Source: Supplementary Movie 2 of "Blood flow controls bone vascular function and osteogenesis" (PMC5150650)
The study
The authors examine how blood vessels are arranged and perfused in mouse long bones, using intravital confocal imaging, immunostaining and treatments that alter blood flow, and ask how flow relates to vessel growth and bone formation.

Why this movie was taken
It is part of the basic description of blood flow in bone, here in the diaphysis (shaft); a companion movie covers the metaphysis. The animal is an anaesthetised, living Flk1-GFP reporter mouse with no other treatment stated. Green is GFP in endothelial cells, marking blood vessels; red is fluorescent dextran injected into the bloodstream (2,000 kDa according to the methods). The caption does not give the age or the bone; the methods describe intravital imaging of metatarsals at 10 days of age. Single panel, 20 frames. The printed clock runs from 0 to 29.744 s, about 1.6 s per frame if evenly spaced; the caption instead says 29 min. Scale bar 20 µm.

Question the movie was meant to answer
What does blood flow look like in the vessels of the diaphysis, and where and how does the red signal change over time?

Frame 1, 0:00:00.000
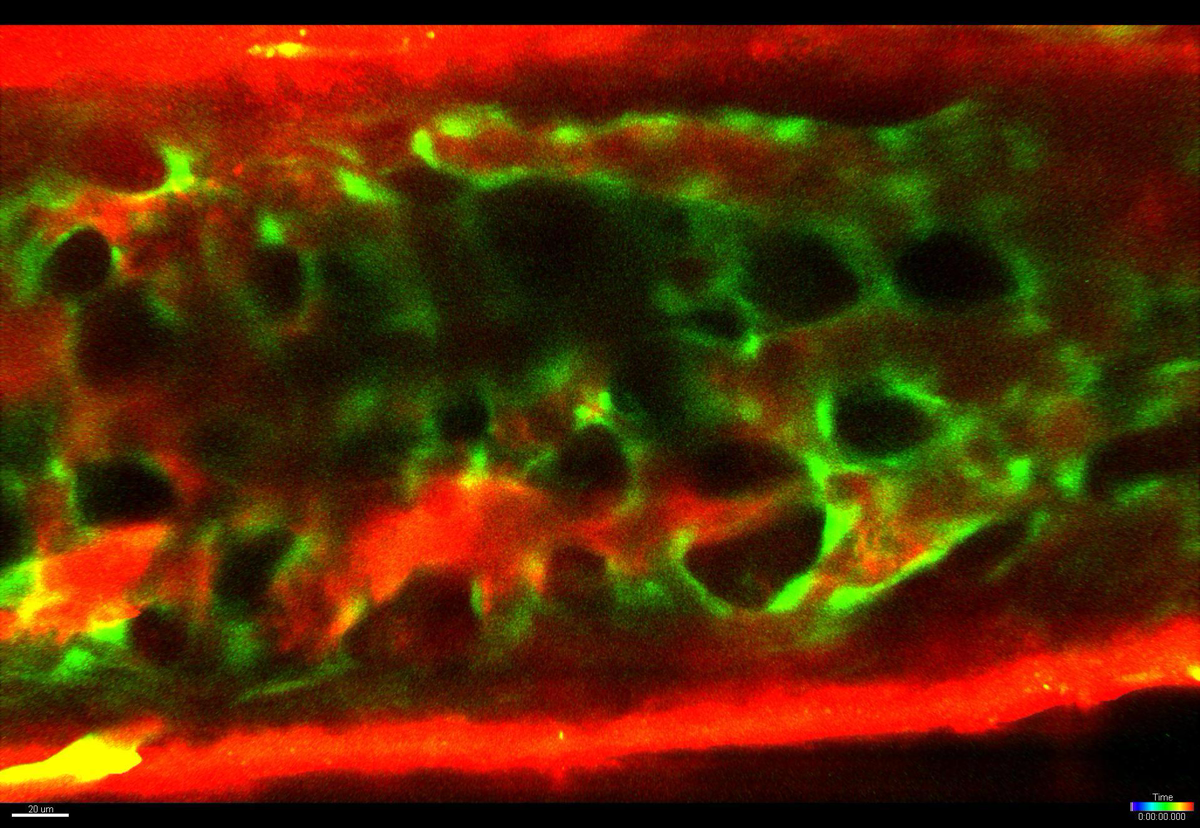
The shaft's marrow is supplied by a branching network of wide, thin-walled sinusoids. In long bones generally, blood from small arteries spreads into these channels, slows, and drains to a central vein, while blood-forming cells crowd the spaces between them and newly made blood cells cross the walls to enter the circulation. Here the Flk1-GFP endothelium forms irregular, interconnected loops around rounded dark islands, probably marrow tissue between vessels. The 2,000 kDa dextran is large enough to stay mostly in plasma where walls are intact, so its movement and brightness can report perfusion, while blood cells exclude it and should appear as passing shadows.

At clock zero tracer is already in the bone, but unevenly: it fills a few broad channels along one side of the marrow strongly, whereas much of the network, including a long vessel near the opposite edge, carries only faint or patchy signal. That could mean uneven delivery, lumens crowded with blood cells, or walls lying partly out of the focal plane; one frame cannot separate these, or show flow direction or speed. The intense bands flanking the marrow lack a clear GFP-lined wall, so they are probably periosteal or surrounding tissue holding dextran or autofluorescing, beyond the dimmer cortical bone, rather than marrow vessels. The following seconds test whether tracer moves, accumulates or stays put.

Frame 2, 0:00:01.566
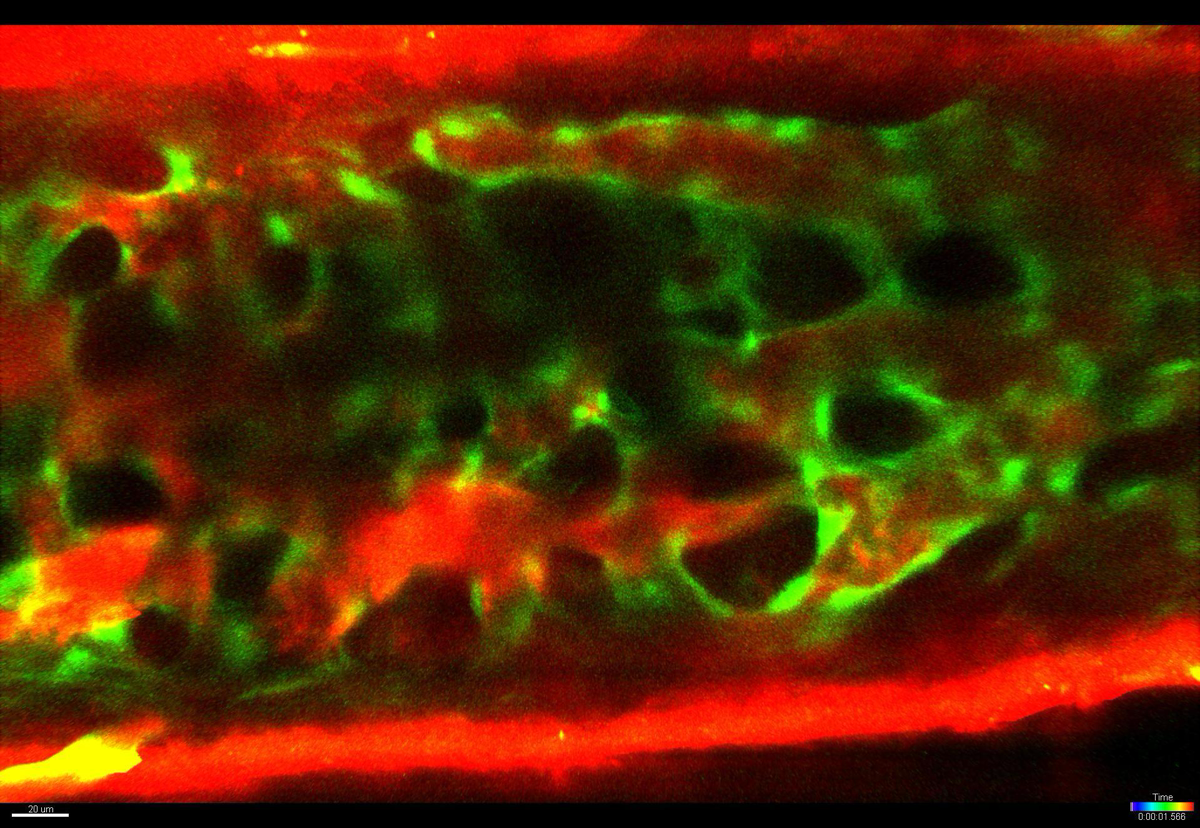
Plasma tracer holds a nearly steady distribution over these 1.6 s. The same broad channels along one side of the marrow stay strongly filled, the long vessel near the opposite edge stays faint, and no dextran front enters either. The uneven filling therefore persists beyond a single frame, and the movie has probably begun after the tracer first arrived.

Steady brightness does not mean still blood, because plasma leaving a segment can be replaced by equally labelled plasma. The mottling inside the long vessel and in the GFP-lined channel beside the large lower island does rearrange, and by several times more than the signal in the bone next to the marrow, so noise alone does not explain it. Blood cells that exclude dextran are probably passing through both. In adult calvarial marrow, red cells move through sinusoids at about 0.2 mm/s (PMC7156750), or some 300 µm in this interval, so individual shadows may not be matchable and no direction can yet be assigned.

The endothelial loops keep their connections; their slight shifts and distortions are probably tissue motion during scanning, not vessel remodelling.

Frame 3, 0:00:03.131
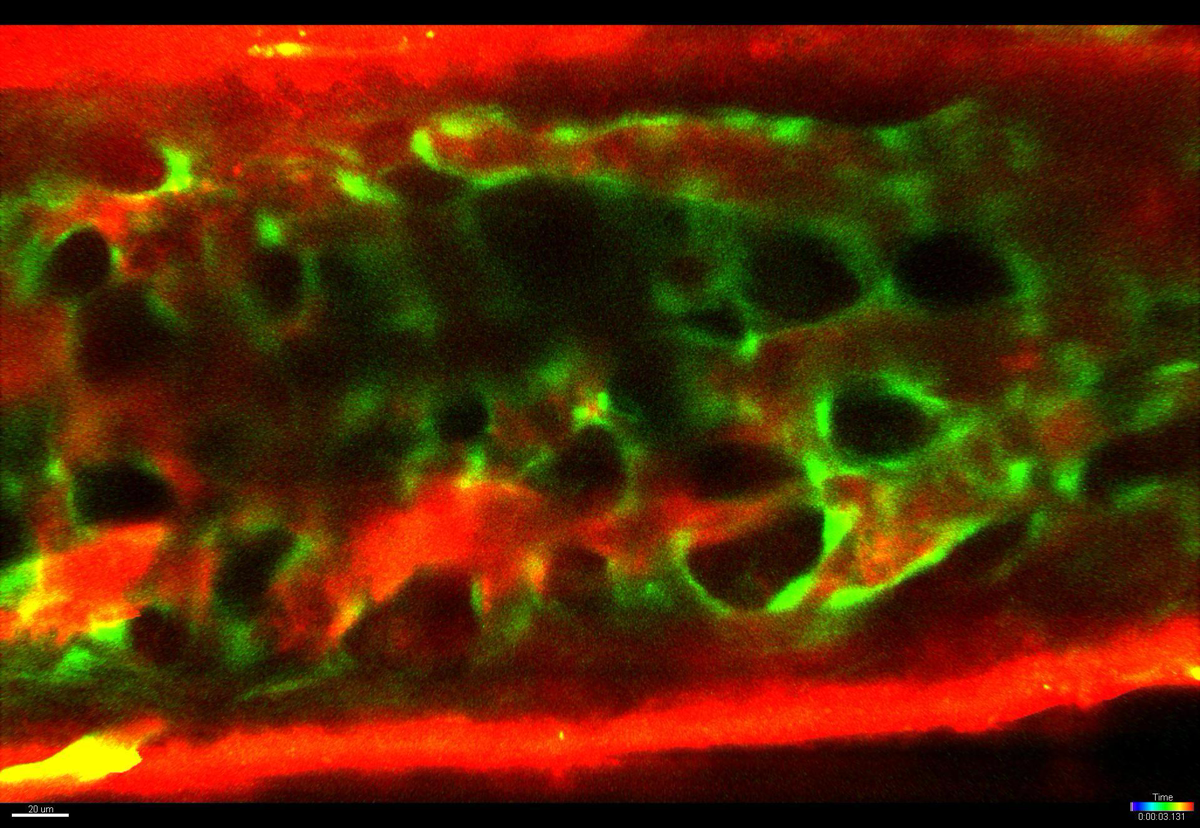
Plasma and blood cells are probably still being exchanged through the sinusoids while the overall tracer pattern holds. In the GFP-lined channel beside the large lower island, the sharp winding dextran streak of the previous frame has given way to a broader, differently placed patch. The walls around it barely move, so the lumen contents are changing rather than the vessel. Shifting gaps between dextran-excluding blood cells would explain this best.

A compact dextran-bright patch, roughly 10 µm across, has also appeared in the dim region between the upper islands and the vessels toward the right end of the field, where nothing comparable was visible before. It could be a pocket of plasma between cells, a circulating cell carrying tracer, or a structure brought into focus by a small tissue shift. Whether it stays, moves or vanishes will help separate these.

The broad channels remain strongly filled and the long vessel faint, with no advancing front, so flow direction is still unresolved.

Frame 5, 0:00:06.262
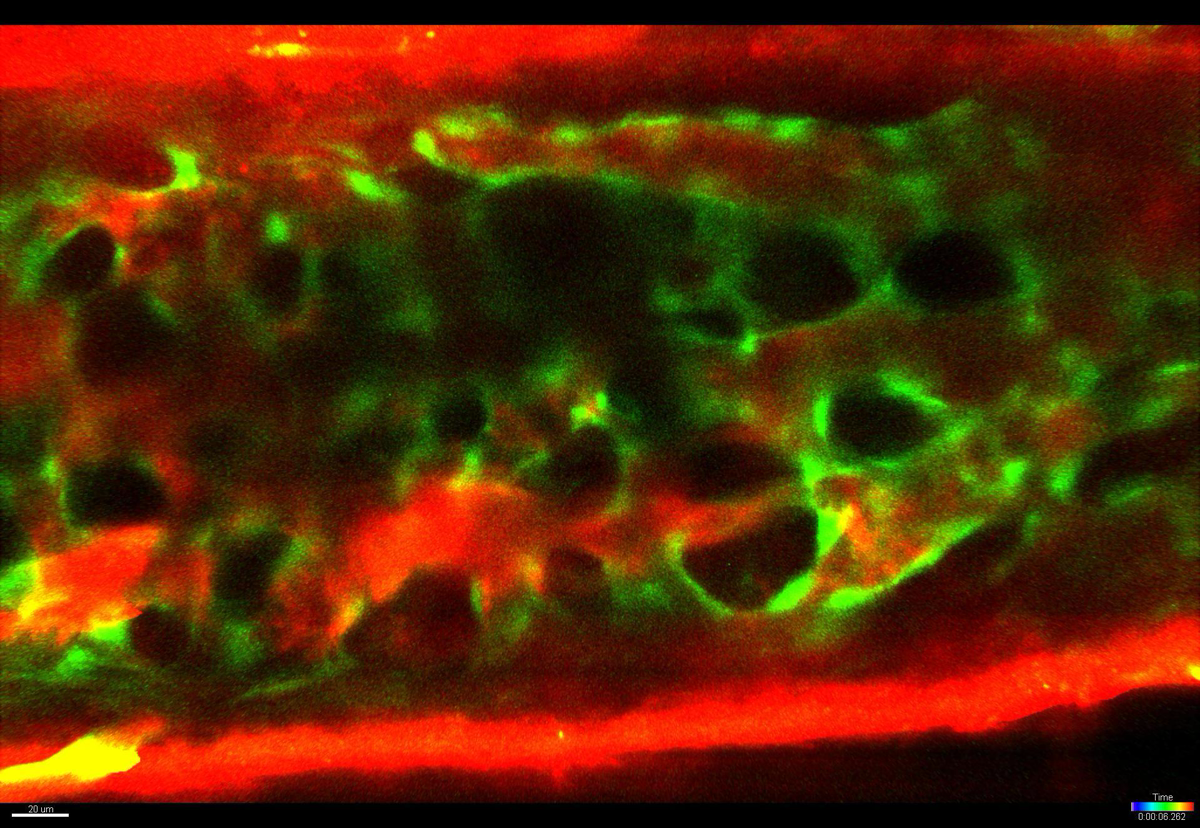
Blood is probably carrying a compact dextran-bright body through the sinusoids, from near the right end of the field into the channel beside the large lower island. The patch seen at 3.1 s was gone by 4.7 s, when a round body about 9 µm across lay beside the GFP-lined island, 46 µm farther on. By 6.3 s that too had gone, and a streak about 10 by 16 µm, the brightest content this channel has yet shown, lay against the large island's wall another 38 µm along much the same course.

The sightings step through connected lumens at similar intervals, so one body moving at about 25 µm/s is the simplest reading. Its size suggests a circulating cell carrying tracer, stretched or smeared as it passes the wall, although separate bodies or plasma pockets would look similar. It gives a first hint of direction: toward the large lower island.

The broad channels and the faint long vessel kept their contrast, so this passage produced no visible net filling or washout.

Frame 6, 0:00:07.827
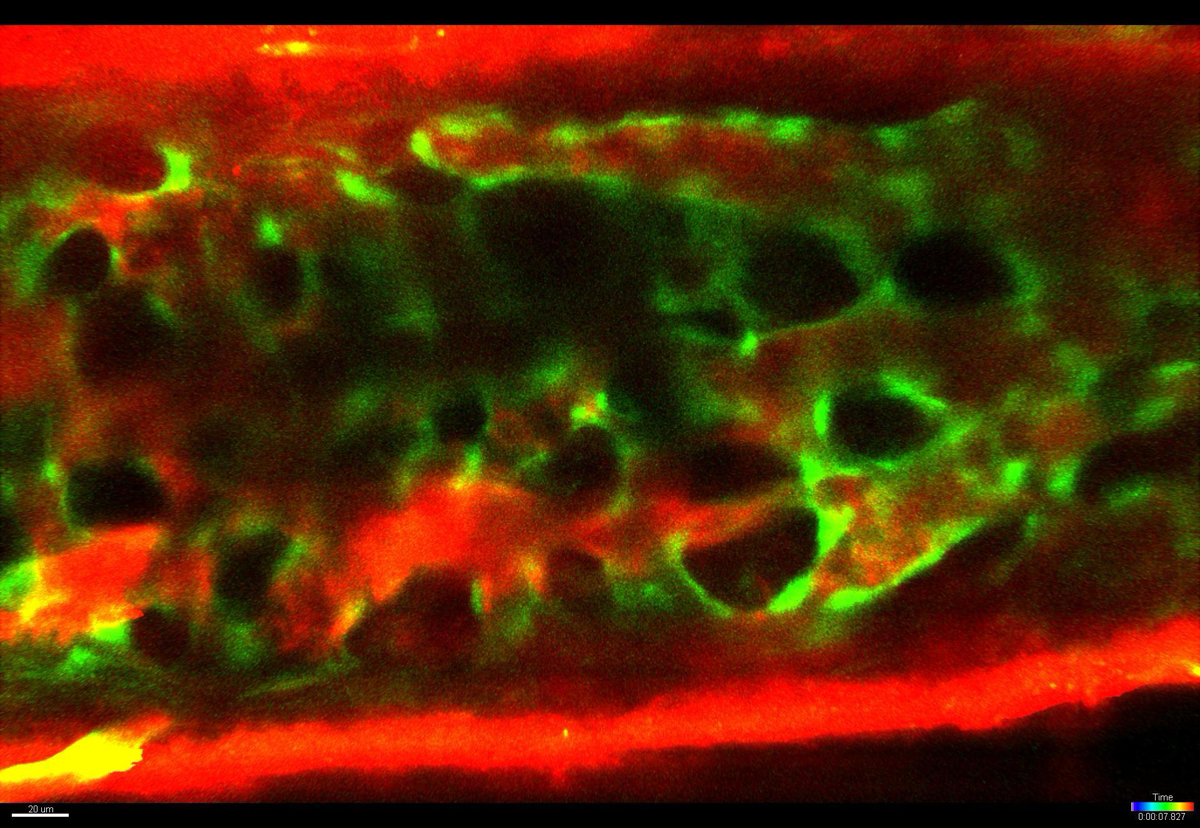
Blood has cleared the bright streak from the channel beside the large lower island. The endothelium it overlapped at 6.3 s is again mostly GFP alone, the wall has kept its shape, and only smaller dextran patches with dim gaps remain in the lumen. Such quick loss argues against dextran bound to or taken up by these endothelial cells, and fits a body that was passing along the wall.

A small bright spot, about 4 µm across, has meanwhile appeared at the foot of the large island, beyond the channel's narrow outlet and about 45 µm past the streak. It lies close to the line of the earlier sightings and one similar step farther on, so it is probably the same body leaving the plane, although a separate aggregate is possible.

The long vessel also shows changing mottling, with dim spots roughly the size of blood cells between brighter patches. That would fit a lumen crowded with moving cells, which could partly explain its faintness, although partial focus remains possible. The broad channels stay strongly filled and no front advances.

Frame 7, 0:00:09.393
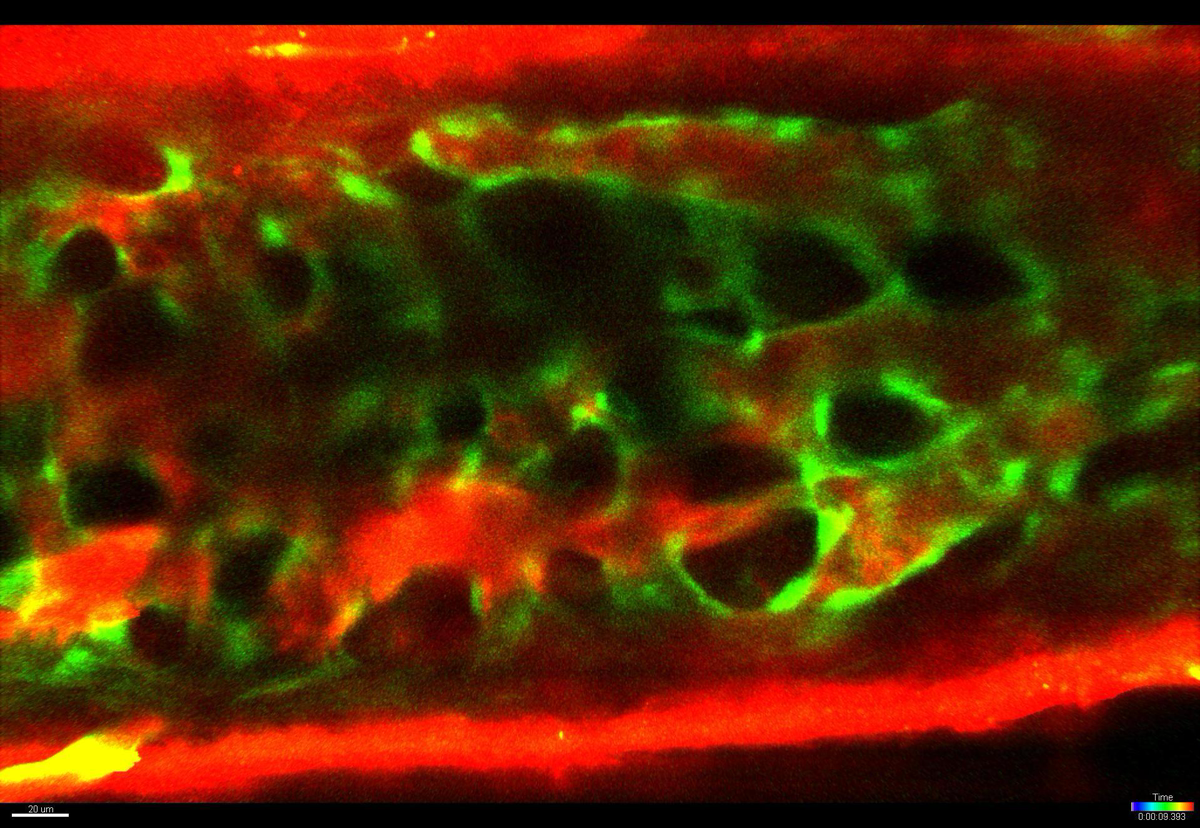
Blood in the channel beside the large lower island has rearranged again. The scattered dextran patches of 7.8 s have merged into a broader plasma-rich area that runs through the middle of the lumen to the outer wall. The dim area against the island-side wall, near the channel's outlet, has been in the same place since the first frame, so it is probably a sheltered recess, a lodged cell or part of the wall rather than passing cells. Elsewhere the walls barely moved while the contents changed, which fits plasma and blood cells moving through rather than progressive filling or leakage.

The small spot at the island's foot is gone. The mottling in the long vessel has also changed, although it remains faint, and the broad channels stay strongly filled.

The islands in the upper marrow shifted together by about 3.5 µm while those lower down lay at rest. Because their endothelial outlines kept their shape, this is probably a brief pulse or breathing movement caught partway through the scan, not vessel remodelling.

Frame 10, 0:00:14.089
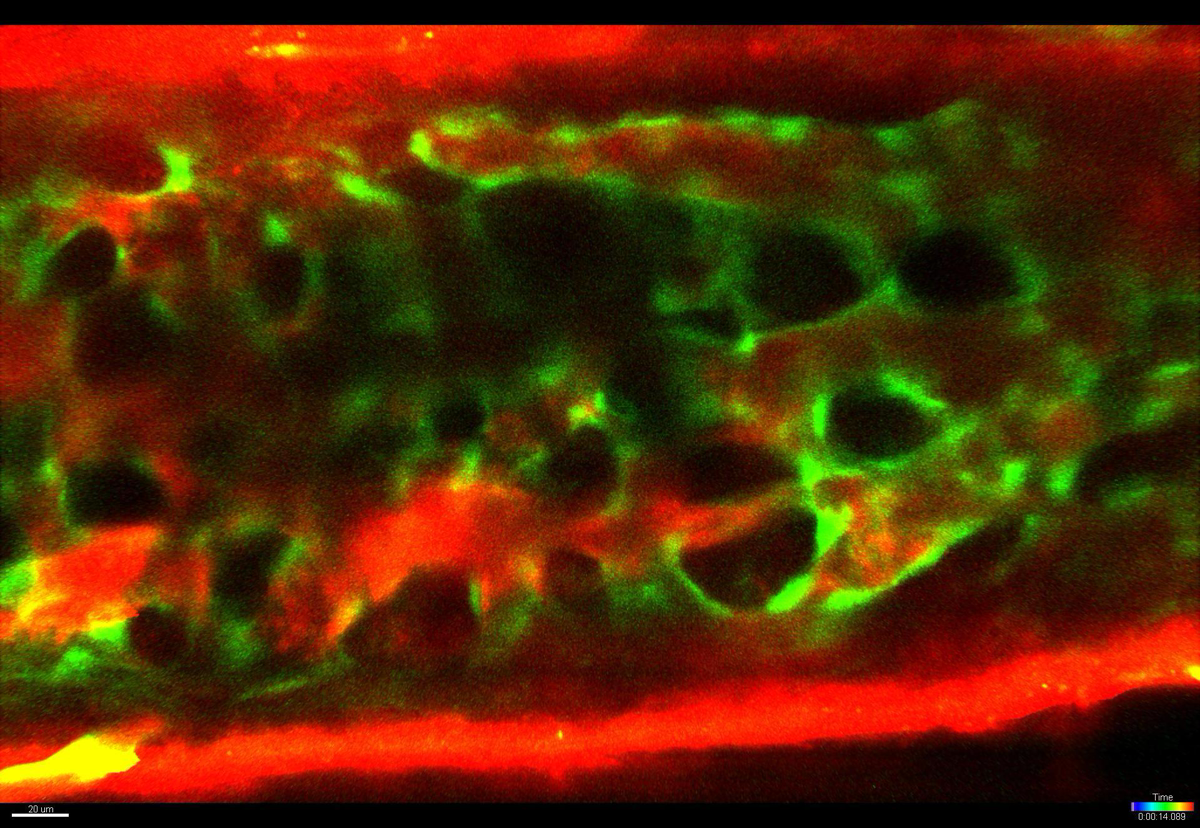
Blood in the marrow keeps exchanging its contents locally while the overall tracer pattern holds. In the channel beside the large lower island, the dextran-rich area changes at each step. By 12.5 s some of it overlaps the GFP-bright endothelium at the island's corner; by 14.1 s that overlap has lessened and patchy dextran lies across the middle of the lumen. Plasma gaps shifting between blood cells remain the likeliest cause, because the walls change little.

The islands still exclude the tracer: even those next to strongly filled channels show no gradual brightening. Over these few seconds, the 2,000 kDa dextran therefore shows no visible spread into them. Marrow sinusoids in general are quite permeable, but such a large tracer should cross slowly, so this does not prove that the walls are tight.

The long vessel stays faint, yet its mottling is different in every frame, so its contents are being exchanged too. The broad channels stay filled. No further bright body marks a path, so the direction suggested by the earlier one is neither supported nor weakened.

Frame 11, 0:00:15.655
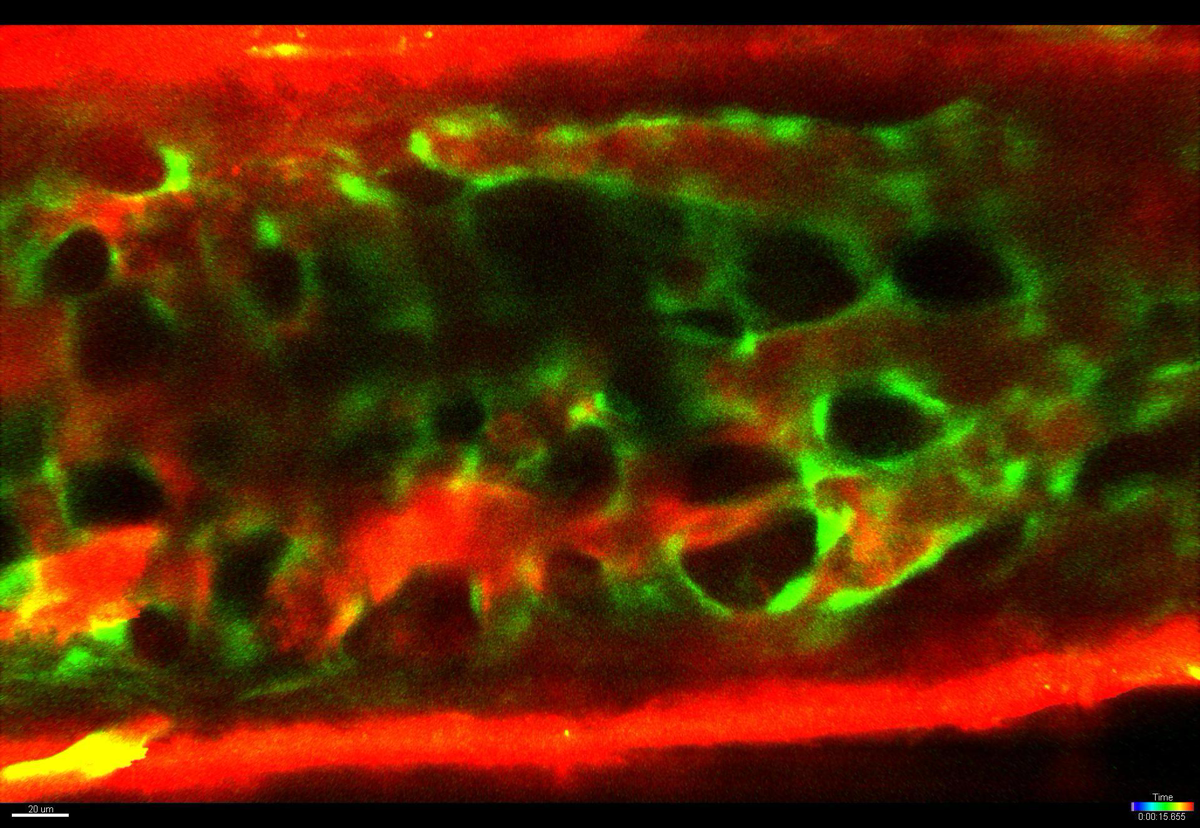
The broad, strongly filled channels keep the same outline and smooth dextran signal, without the shifting cell-sized shadows seen elsewhere. About half of their brightest stretches lie at the top of the display range, so passing blood cells could be hidden. These lumens may be rich in plasma with few cells in the plane, but fast, slow or nearly stagnant blood could all look this steady, and flow here cannot be judged from brightness.

In the channel beside the large lower island, the dextran patches have rearranged about as much as in other intervals and far more than the signal in neighbouring bone, so blood cells and plasma are still moving through. They now gather in a patch close to the island. The neighbouring islands stay dark.

The upper islands, displaced about 2 µm along the shaft at 14.1 s, have returned to rest, while the lowest tissue is now displaced the same way. Like the shift at 9.4 s, this is probably a brief breathing or pulse movement met at different points of the scan.

